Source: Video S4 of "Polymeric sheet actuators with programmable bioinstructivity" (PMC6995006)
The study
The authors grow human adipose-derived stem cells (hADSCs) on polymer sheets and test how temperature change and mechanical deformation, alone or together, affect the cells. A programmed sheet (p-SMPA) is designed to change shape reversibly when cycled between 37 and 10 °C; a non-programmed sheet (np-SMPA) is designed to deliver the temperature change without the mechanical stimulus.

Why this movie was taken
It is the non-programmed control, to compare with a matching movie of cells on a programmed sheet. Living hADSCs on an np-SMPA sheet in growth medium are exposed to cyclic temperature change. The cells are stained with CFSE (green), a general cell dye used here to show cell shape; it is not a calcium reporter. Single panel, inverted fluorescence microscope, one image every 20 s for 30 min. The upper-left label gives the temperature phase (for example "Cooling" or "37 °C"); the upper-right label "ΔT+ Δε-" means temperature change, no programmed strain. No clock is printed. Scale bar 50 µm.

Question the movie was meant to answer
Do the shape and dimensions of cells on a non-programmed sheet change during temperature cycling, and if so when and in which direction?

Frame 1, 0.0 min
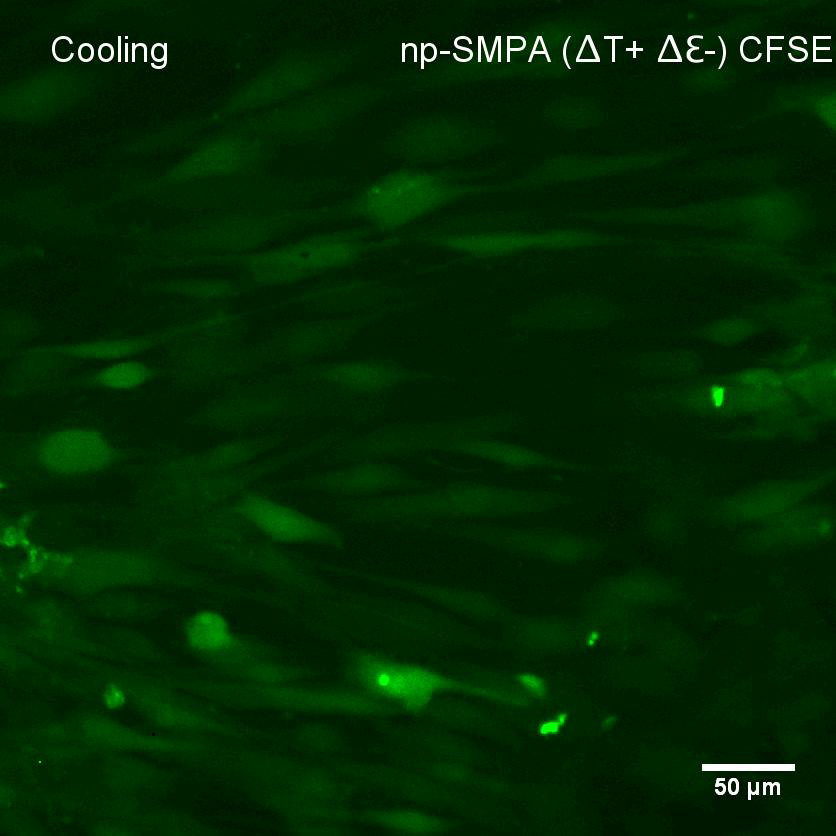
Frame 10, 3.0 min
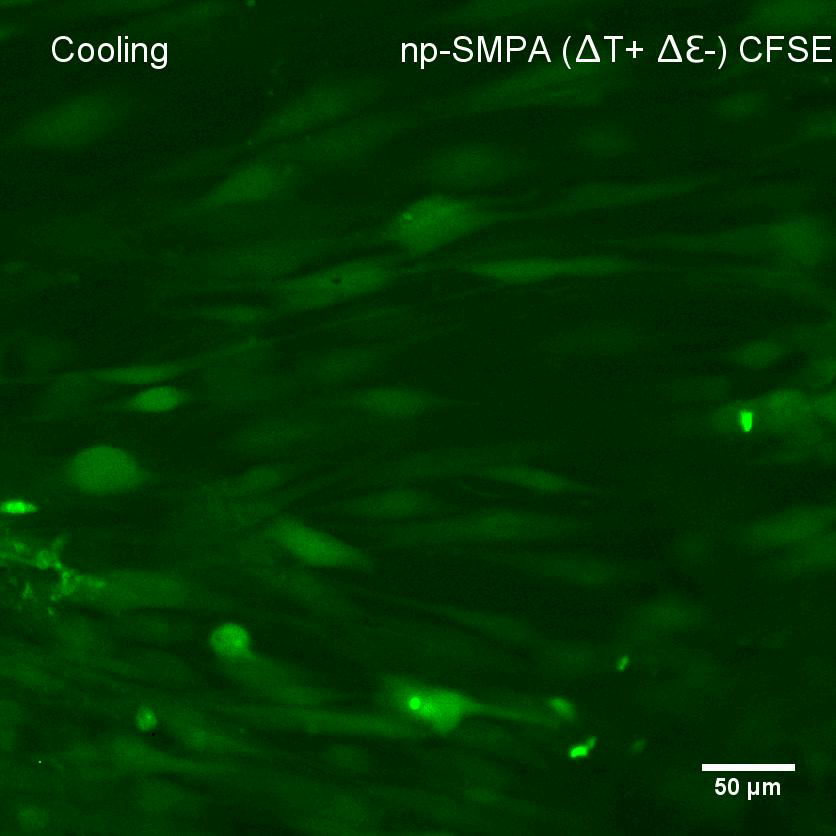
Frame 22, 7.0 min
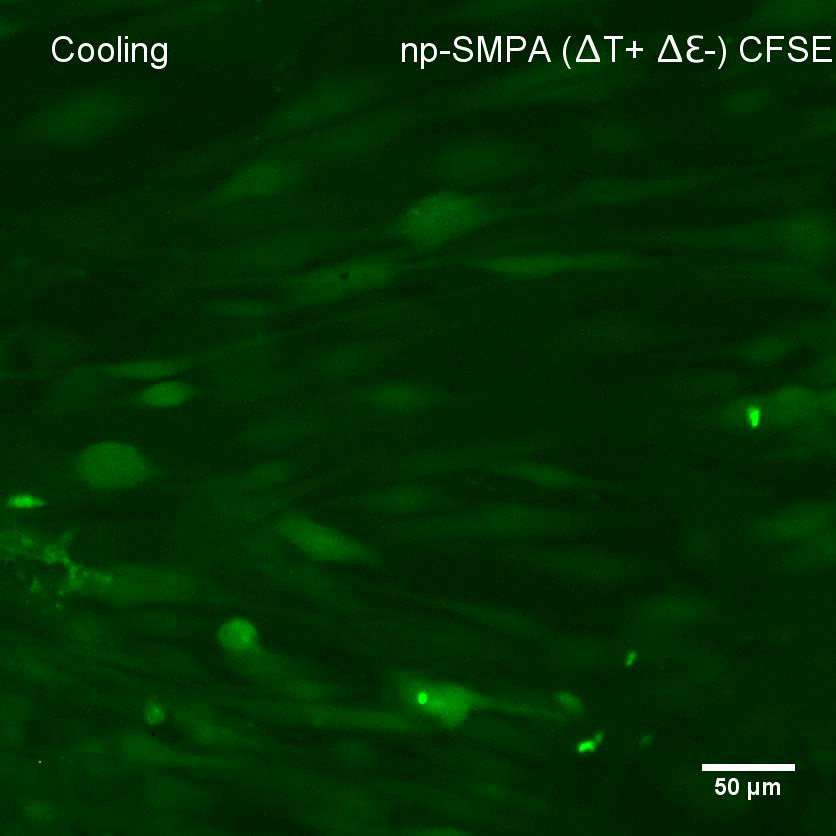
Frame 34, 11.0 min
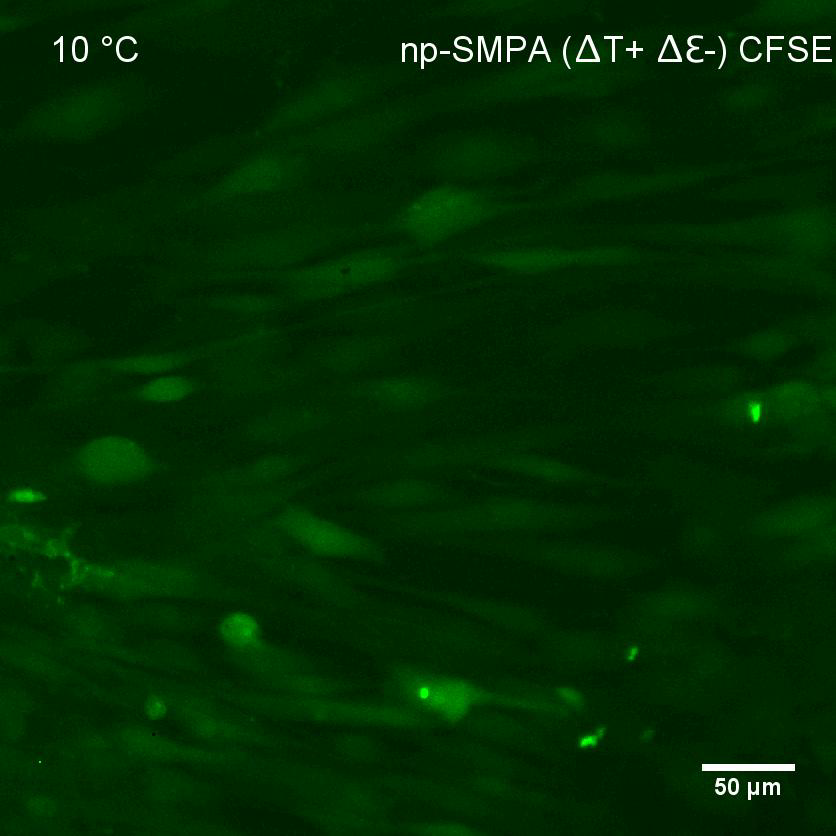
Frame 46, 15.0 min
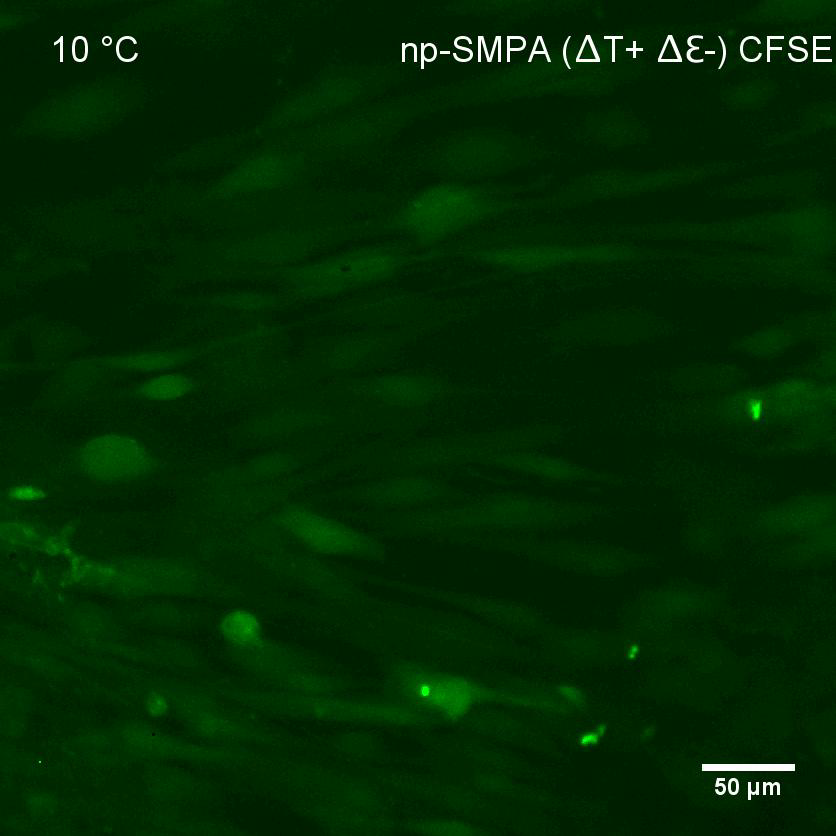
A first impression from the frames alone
Round cell shifts and contracts on cooling, then returns on rewarming. By 3 min this cell had moved about 8 µm relative to its neighbours and lost about a quarter of its outline area. It kept that offset through the whole 10 °C hold, then came back to within about 2 µm by 20.0 min. The offset persisted while layer drift nearly stopped, so steady drag does not explain it. An elastic tether, or a weakly attached cell whose cortex contracts when microtubules are lost, would fit (inference). A cell standing above the focal plane on a sheet that tilts with temperature could also appear to shift sideways. Its opposite behaviour to firmly spread neighbours raises the possibility that cold sensitivity depends on adhesion state.

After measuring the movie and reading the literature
Round cell's cold shift is shared by debris
When the dish was chilled, one round stem cell moved about 8 micrometres against its neighbours and moved back on warming, but a 5-micrometre speck nearby made nearly the same move, so the shift is probably passive and not a cold response special to that cell.

Human stem cells on a non-programmed sheet were cooled to 10 °C and rewarmed. The first reader noticed one compact round cell that shifted against its neighbours, shrank and returned, and suggested that cold sensitivity depends on adhesion. The cause cannot be tested here: there are no beads, z-stacks, inhibitors or cytoskeletal markers.

The observation holds for 1 cell in 1 cycle. After removing the layer's motion with an affine fit to 17 landmarks, the cell moves 7.9 µm up and left by 3 min, holds 8-8.7 µm through the cold period, and returns to about 1.9 µm by 20 min and near zero by 24 min. Its projected area falls from 358 to about 256 µm² and recovers to 311 µm²; edge sharpness is alike at start and in the hold. Two partly saturated bright objects also shrink by this measure, so area needs care.

The interpretation is not supported. A speck about 5 µm across, roughly 60 µm away, makes nearly the same excursion: (-4.9,-6.5) µm on cooling against (-5.2,-8.8) µm, correlated at 0.96 and 0.98. A large blunt cell shifts about 3 µm the same way. The round body also moves away from the tail it seems joined to, whereas contraction toward that tether would shorten the neck.

The best explanation, about 60% likely, is a passive displacement shared by 3 of about 20 tracked objects. That they are raised or loosely held, and that thermal flow or an overlying layer moves them, is inference. Counting against it, most other compact bodies do not move, and the speck starts slightly later and overshoots on return. Its tracker had no null test. Tilt is unlikely because widely separated features stay in focus, but depth of field was assumed.

In the programmed-sheet movie one tethered round cell lags by 5.4 µm at 3 min and relaxes to 2.2 µm. The held offset therefore repeats in 0 of 1 testable movie. Other movies opened lack a comparable cell.

The source paper's text passages, Fig. 1, Fig. S1, Fig. S7 and supplementary text do not report it. Searches found no report of the same event.

The shrinkage remains open. A pivoting body seen from another side could look smaller, and an internal bright spot does change position; real contraction is possible but unproven. Interest is low.

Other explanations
1. Cortical contraction after cold microtubule loss in a weakly attached cell. For: area falls about 28% and partly recovers, 1 of 1 cell. Against: the speck makes nearly the same displacement; the body moves away from its visible tether; no cytoskeletal marker. As cause of the displacement about 10%; as a contributor to the area change about 35%.
2. Sheet tilt seen as parallax. For: gives one direction to all raised objects. Against: affine strain stays below about 1%, which alone does not exclude a symmetric tilt; features hundreds of µm apart keep similar edge sharpness at the start and in the hold, which I estimate limits tilt change to about 2-3 degrees, or about 1 µm for a 25 µm tall cell, where about 20 degrees would be needed. The depth of field is assumed, not measured. About 9%.
3. Elastic pull by an unseen second tether at upper left, acting on this cell alone. For: a process pointing left appears after rewarming. Against: does not explain the speck. About 13%.
4. Viscous drag from layer movement only. For: the sm03 lag behaves this way. Against: here the offset persists about 15 min while layer drift slows. About 5%.
5. Focus or display artefact. Against: smooth over the focus and brightness steps, while other objects in the same frames do not shift. About 3%.

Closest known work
Nearest opened: PMC6995006 (passages and figures), the same experiment; it reports spread cells following the sheet, and nothing on rounded cells moving against it. PMC12849310 (opened in passages): cortical actomyosin flow in detached Dictyostelium; no cooling found in the passages read. Abstract openings only: PMC4696517 (rounded mitotic MDCK cells contract their actomyosin cortex; no cooling), PMC7339229 (microtubule-depolymerising drug activates GEF-H1/Rho/ROCK and blebbing; drug, not cold), PMC7399486 (GEF-H1 links microtubule loss to contractility). Searches in checks returned no paper on phase-locked displacement of loosely attached cells during cooling. Left as new: only a single, one-cycle case of a likely passive shift.

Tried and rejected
Generic blob linking across the field failed (a check crashed; a check found thousands of noise peaks and mis-tracked the speck); not used. Dense patch matching in a check gave ambiguous jumps along elongated cells; only its image panel is used. Landmark low440 and patches lay_left and lay_low were left out of the fit (low440's track was inconsistent; lay_left's window overlaps the round cell). Grid tracks in sm03 were unreliable on rewarming; not relied on. Tilt, focus change and simple drag were considered and found insufficient. Not run: a random-window null for the speck tracker.

